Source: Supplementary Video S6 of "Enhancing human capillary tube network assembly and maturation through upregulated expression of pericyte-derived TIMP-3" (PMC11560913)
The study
The authors grow human umbilical vein endothelial cells, alone or with human brain vascular pericytes, in 3D collagen type I gels in serum-free medium with defined growth factors, where endothelial cells form tubes. The pericytes carry a doxycycline-inducible transgene for TIMP-3, a metalloproteinase inhibitor, to test whether raising pericyte TIMP-3 affects tube assembly.

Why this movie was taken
It is the uninduced control, a co-culture with transgene-carrying pericytes but no doxycycline; a second field of this condition. Single greyscale transmitted-light panel, 10x objective. The pericytes also carry GFP, but no fluorescence is shown, so cell types are not colour-coded. Filmed from 72 to 120 h of culture, one image every 15 min. The printed clock starts at 0 and appears to restart after 24 h, so the last reading, 21:15, is about 45 h after the start. Scale bar 100 µm.

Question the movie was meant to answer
Without doxycycline, how do the shape, width, length and branching of the tubes behave over this period?

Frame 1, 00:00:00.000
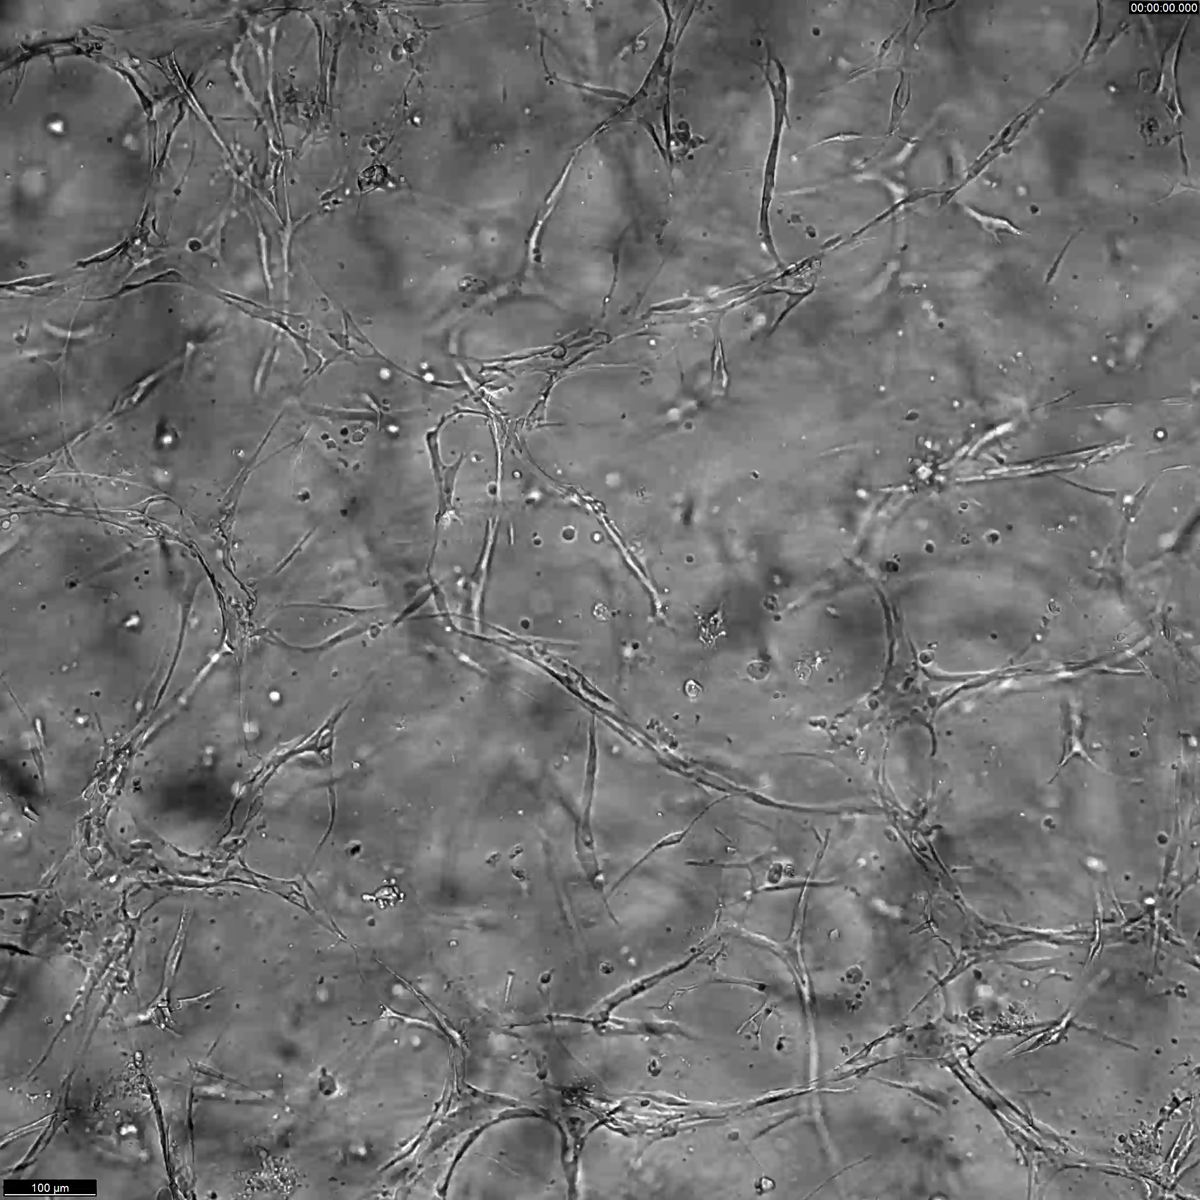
Endothelial cells in this collagen I gel have already spent three days building a capillary-like network with pericytes. In such cultures, endothelial cells use membrane-type metalloproteinases to digest tunnels through the collagen and open lumens, while pericytes are recruited along the outer tube surface. There the two cell types lay down basement membrane, and tubes typically stay narrow and elongate. Pericyte TIMP-3 can block the proteinases, limiting further matrix digestion and stabilising tubes. Here the TIMP-3 transgene should be uninduced, so the film gives the baseline: what tubes do with only the pericytes' own inhibitor supply.

At 72 h the network is established but incomplete. Long, slender cords link into multicellular branch points, and several show paired parallel borders, as in the diagonal cord of the close-up, consistent with a lumen, although two cells lying side by side could look similar. Other branches end blindly in the gel, some with fine forked processes that suggest sprouting tips. Isolated spindle-shaped and branched cells may be pericytes or unincorporated endothelial cells; shape alone cannot decide. Rounded, granular bodies scattered between cords are probably dead cells and fragments, some perhaps cells that never joined a tube. Blurred cords show that the network continues above and below this plane.

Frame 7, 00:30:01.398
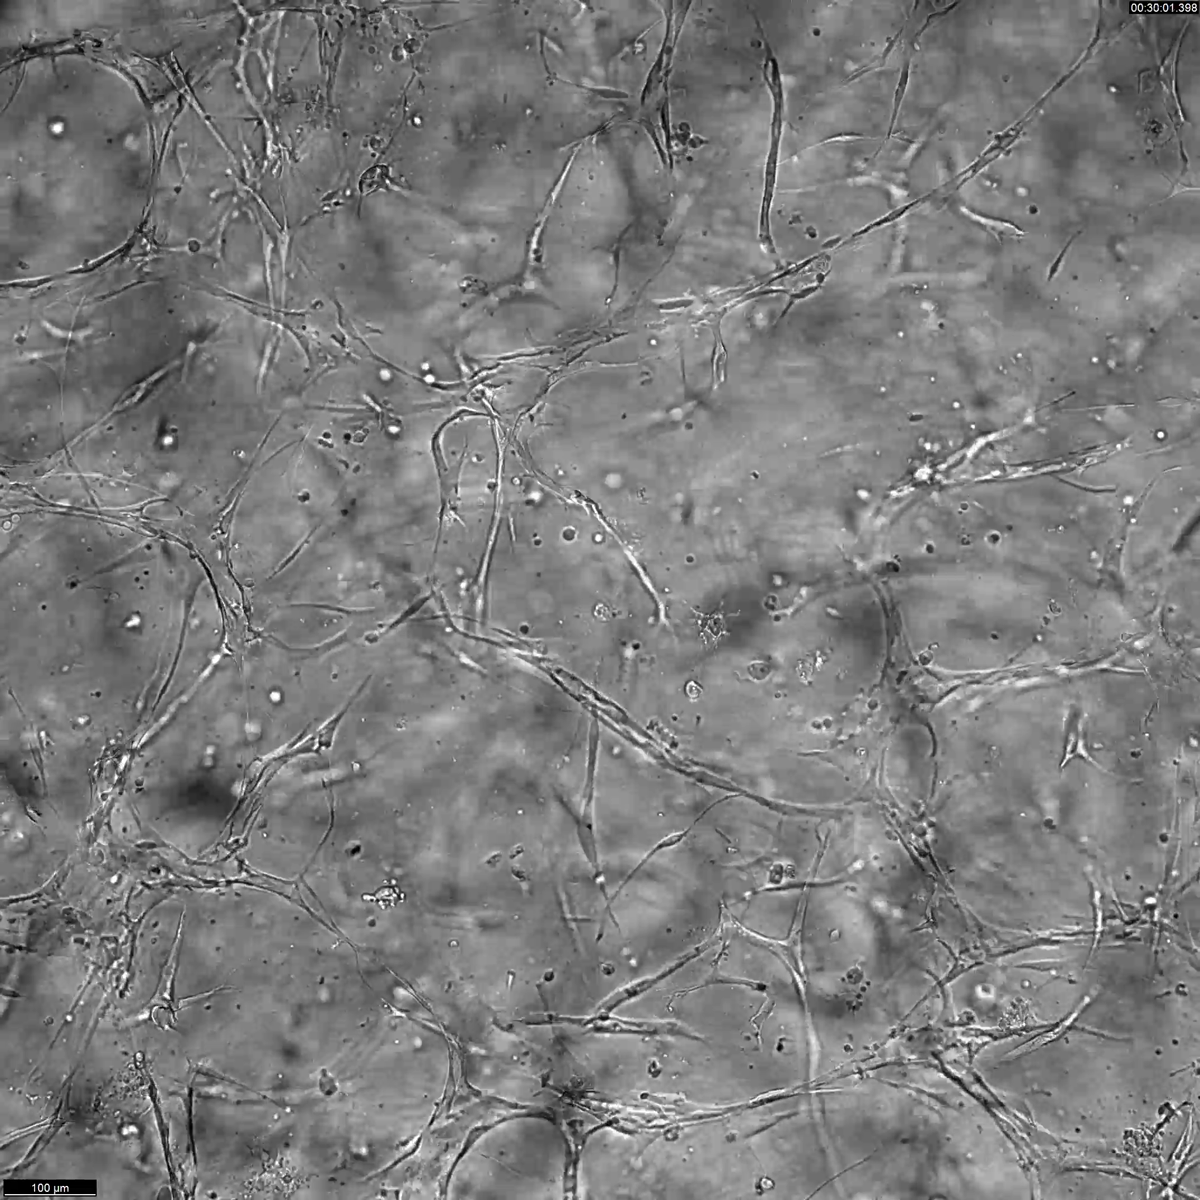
Over this half hour the network holds its layout while cells reshape at free ends. The main cords, their branch points and their widths look essentially unchanged, as expected if widening or lengthening depends on slow collagen digestion.

The clearest change in the close-up is beside the blind-ended branch. A neighbouring spindle-shaped cell, already anchored toward the diagonal cord at its other end, pushes its lower process about 50 µm further into the gel, crossing the branch's tip, mostly in the second quarter-hour. This is probably actin-based protrusion by a migrating endothelial cell or pericyte. The branch itself does something different: its broad, webbed end narrows while its own thin leading process lengthens by only about 15 µm, so the web retracts more than the tip advances. Other free processes, such as the short forked cell beneath the lower network, also change shape.

Near the top, a previously continuous cord now shows a gap. A retracted cell contact is possible, but a small focus shift could also hide the link, so I would not call it a break yet.

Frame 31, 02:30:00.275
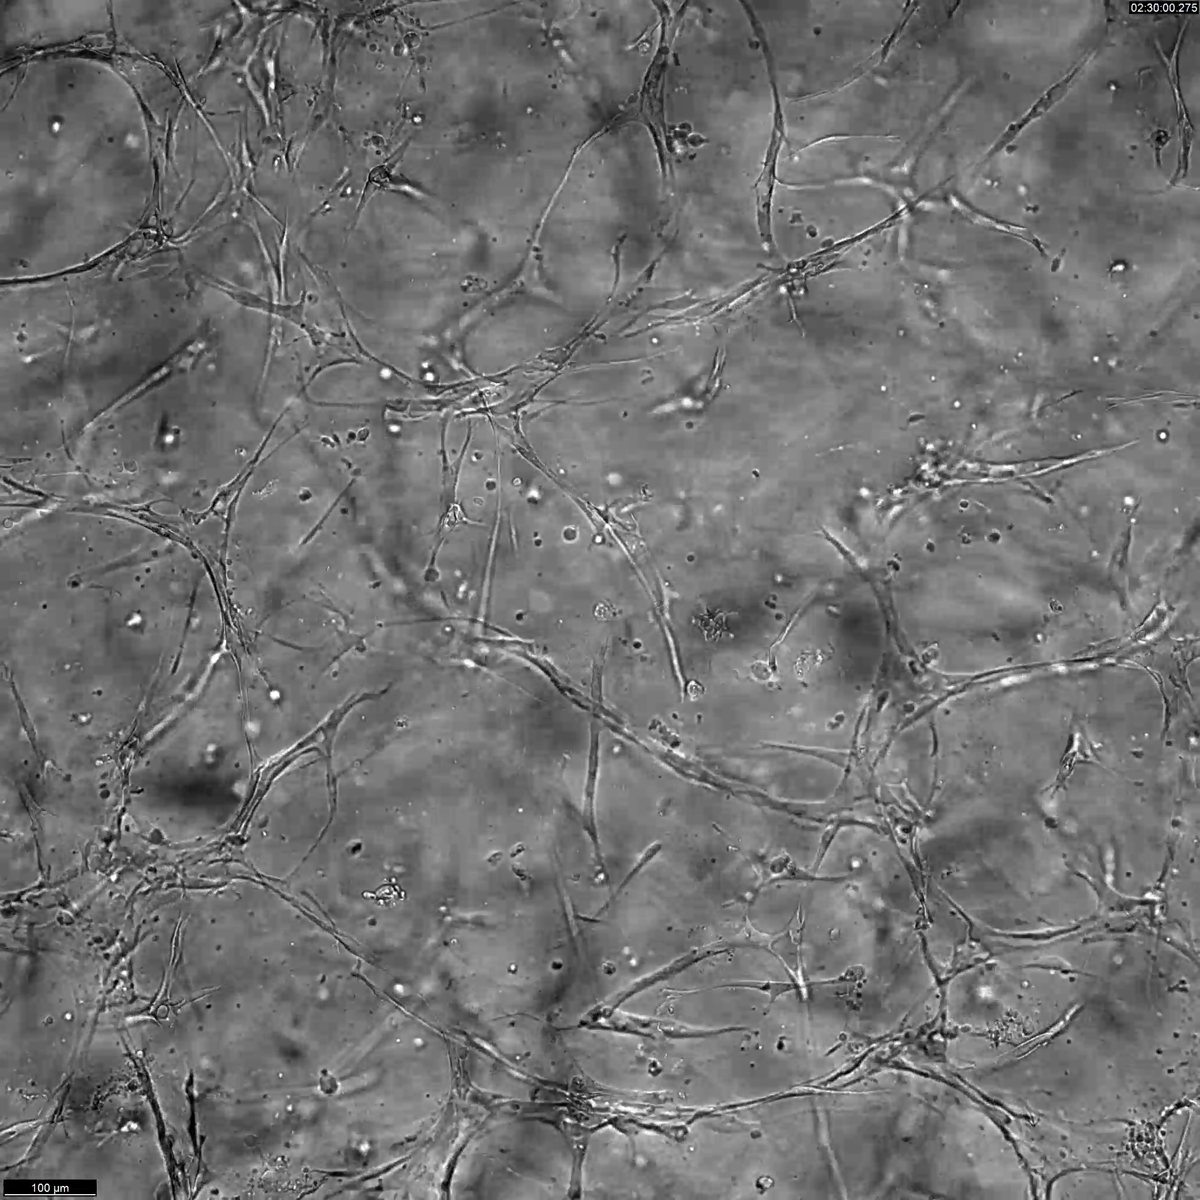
The network keeps its main cords while free cells and branch tips actively test, extend and give up links. The blind-ended branch near the centre advances about 70 µm through the gel, mostly in the first hour, then slows as it reaches a rounded body. At that speed, the leading cell is probably pushing a thin protrusion rather than opening a new lumen.

Withdrawal happens in parallel. In the close-up, the spindle cell that reached toward the long diagonal cord pulls that process in, ending as a short cell separate from the cord. Below, a V-shaped branch loses its process on one side while an arm extends on the other, and its bridge to the neighbouring branched cell thins. The short forked cell straightens and lengthens.

The diagonal cord persists without clear widening, suggesting that established tubes are more stable than tips. Near the top, a cord now looks continuous; if it is the earlier gap, that weakens the idea of a lasting break.

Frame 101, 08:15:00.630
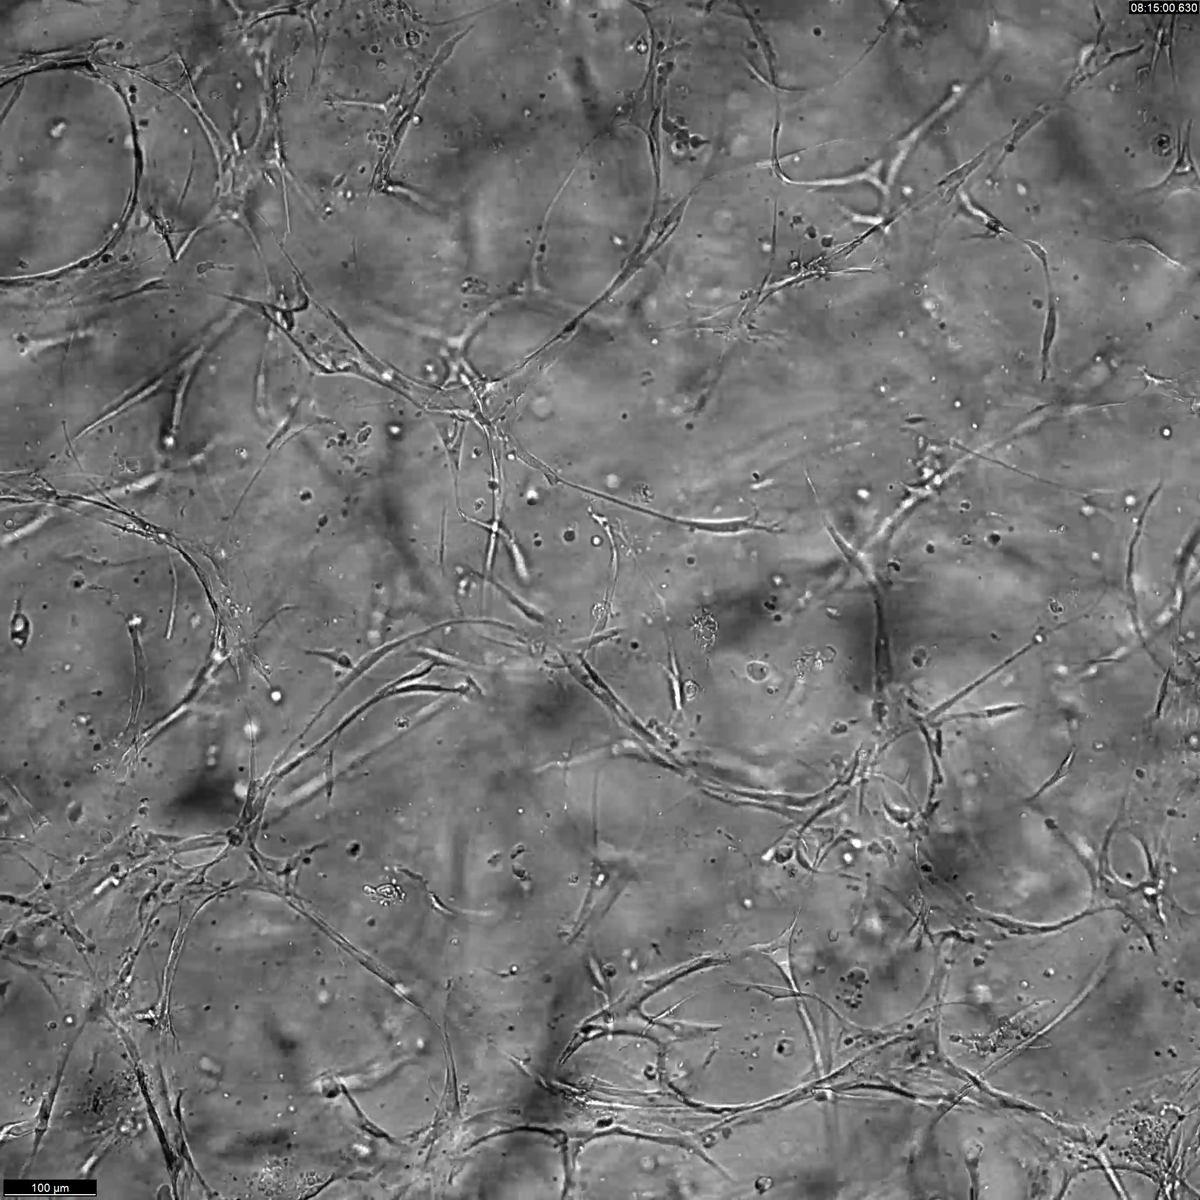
Over nearly six hours the co-culture rewires its network, losing some multicellular links while making new ones. This qualifies my earlier view that established tubes are stable: in the close-up, a thick cord leaving the branch point thins and disappears within about three hours, and a thin, straight process later spans much of the same gap. The link to the lower network also loses continuity, although drift out of focus may exaggerate both losses.

Elsewhere, branches from the lower-left hub lengthen, and one arches across to the diagonal cord's upper end, apparently joining it. The previously stalled central branch is replaced by one running on a different course, leaving separate fragments behind. These changes probably combine actomyosin-driven retraction, loosening of cell junctions and migration through collagen. In other work, endothelial cells reuse matrix tunnels left by earlier tubes, which could speed reconnection.

Tubes remain slender without general widening; contact alone does not show that lumens have joined.

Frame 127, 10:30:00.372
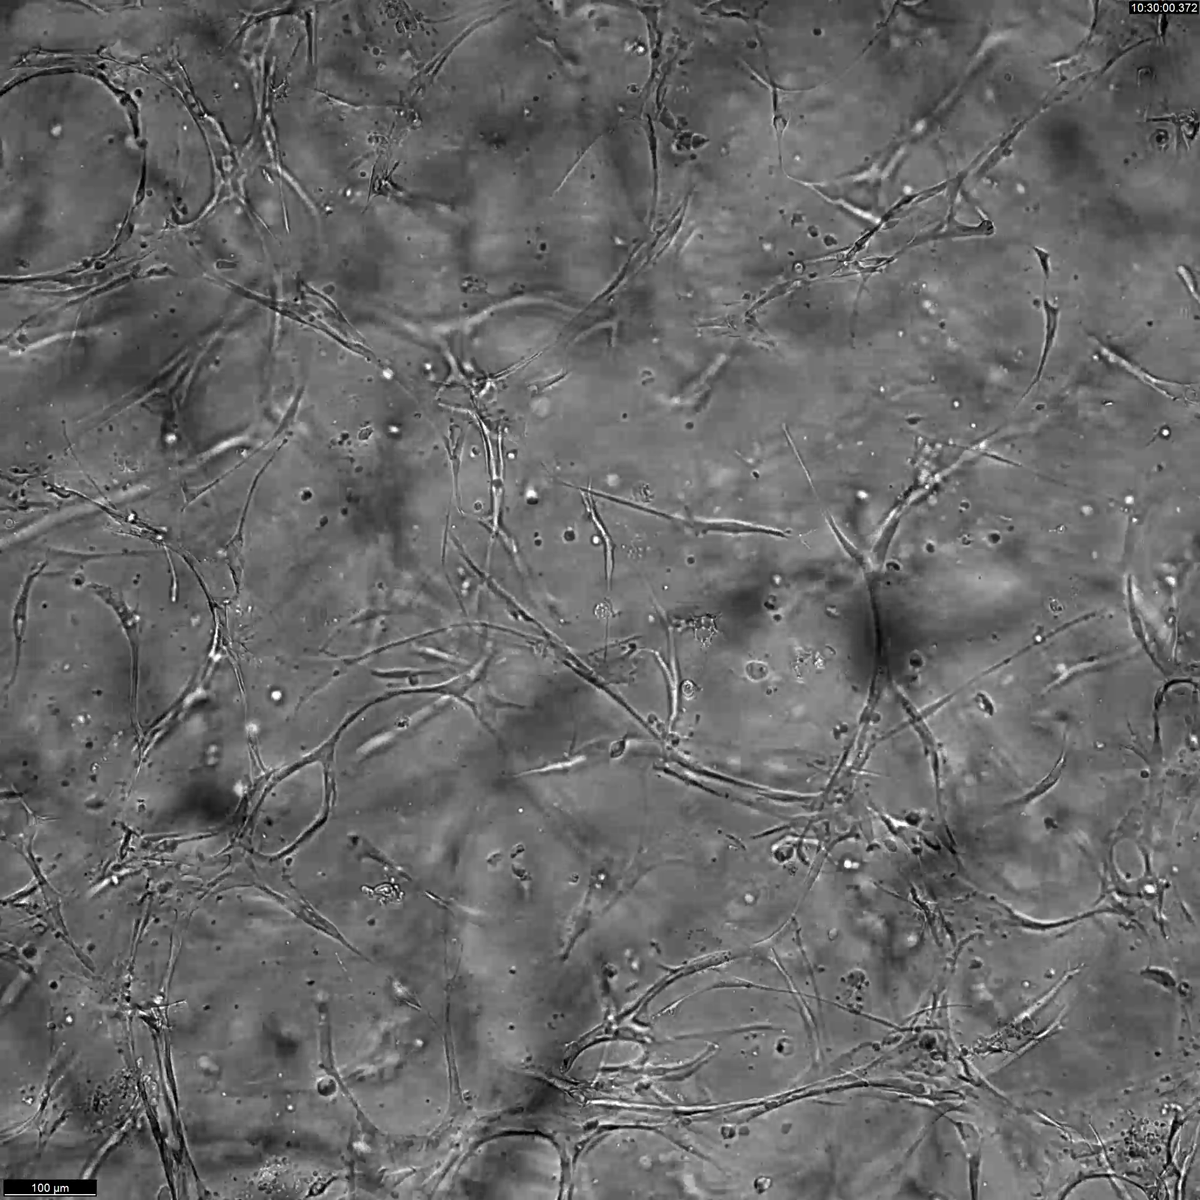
The network keeps trading links: cells give up some contacts, tighten others and build replacements within two hours. A branch descending from the central hub meets the diagonal cord, forming one long, straight strand. The arch that earlier seemed to join this cord loses its lower leg, so that contact was short-lived.

In the close-up, the hooked branch below the junction straightens and extends downward, as expected if its cells pull against new adhesions. A thin process now joins the junction to the lower network, spanning a route resembling the earlier lost link. A spindle cell beside the junction briefly touches its curved neighbour, loses its processes and rounds up; detachment, death or preparation for division are all possible.

Breaks continue too: the branch below the lower-left hub develops a gap, and the cord entering the central hub fades, partly perhaps through defocus. Remodelling thus exchanges connections without obvious tube widening; whether the new strands contain lumens remains unresolved.

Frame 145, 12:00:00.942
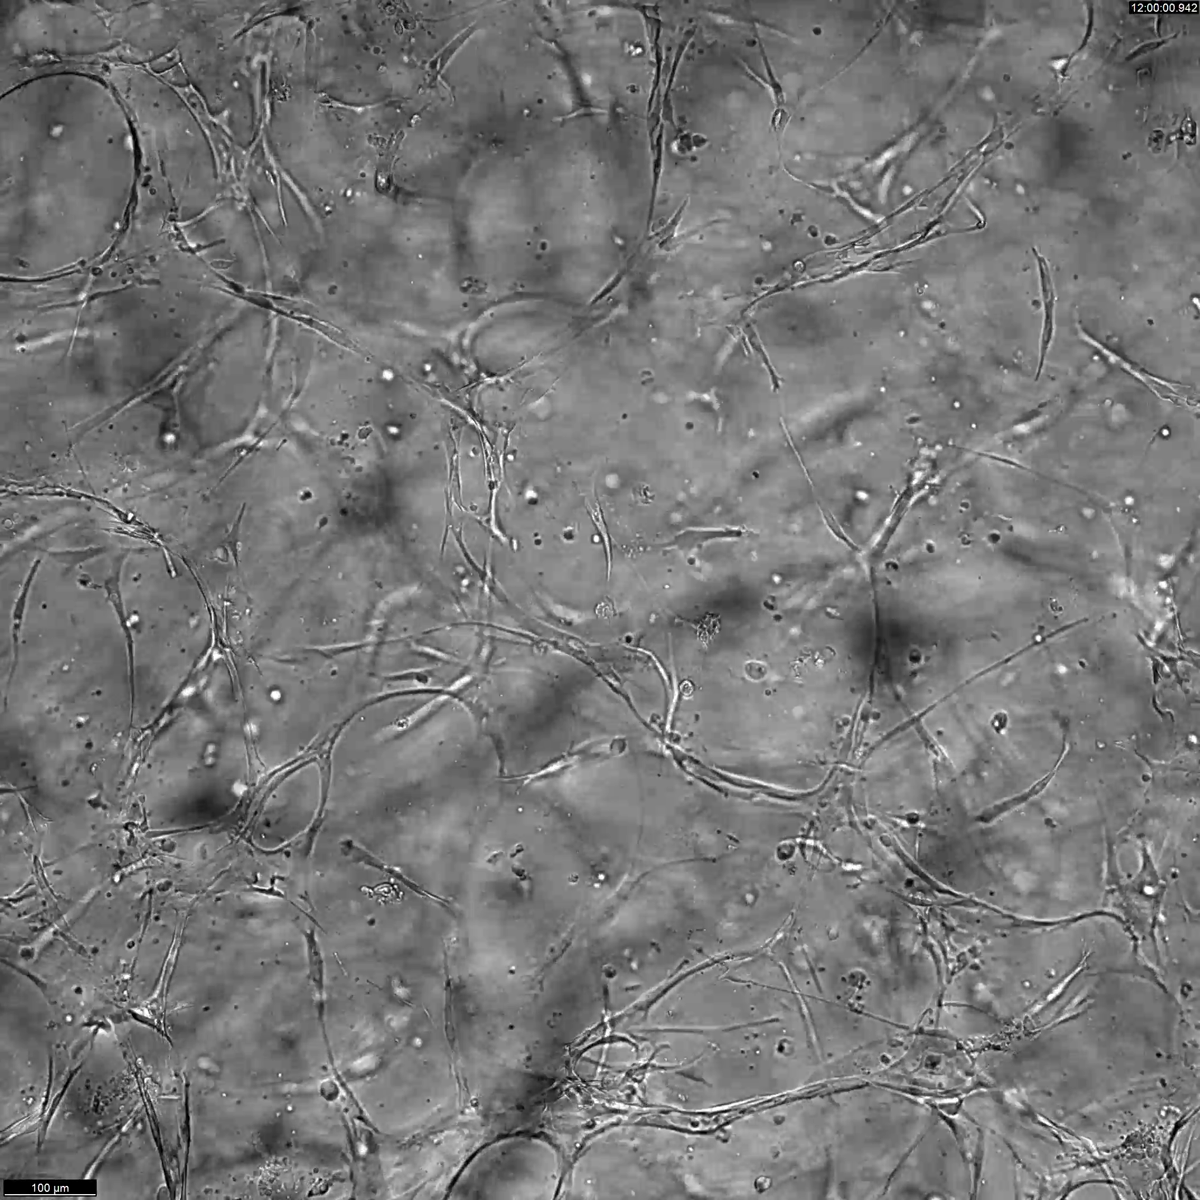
The cells are pulling some cords into tighter lines while abandoning weaker bridges. At the close-up junction, the diagonal cord's corner rounds into a smooth curve joining the upright cord. A cord with paired borders now leads from beside it to the lower-right network, while the other limb of the fork fades. This could be one strand shifting under tension or a new link replacing an old one; part of the loss may be defocus.

The thin process reaching the lower network disappears late in the interval, leaving a frayed tip, so that reconnection was temporary. Nearby, the arch's free end and a spindle cell extend to meet in a V.

At upper right, the loose multicellular cord straightens and sends out a branch that stops roughly 35 µm from a process rising from the Y-junction, perhaps reaching toward a new connection. Below and left of that gap, an isolated bipolar cell shortens from about 250 to 90 µm. Tubes show no general widening, so change still comes mainly from rerouting, probably through contractility and migration.

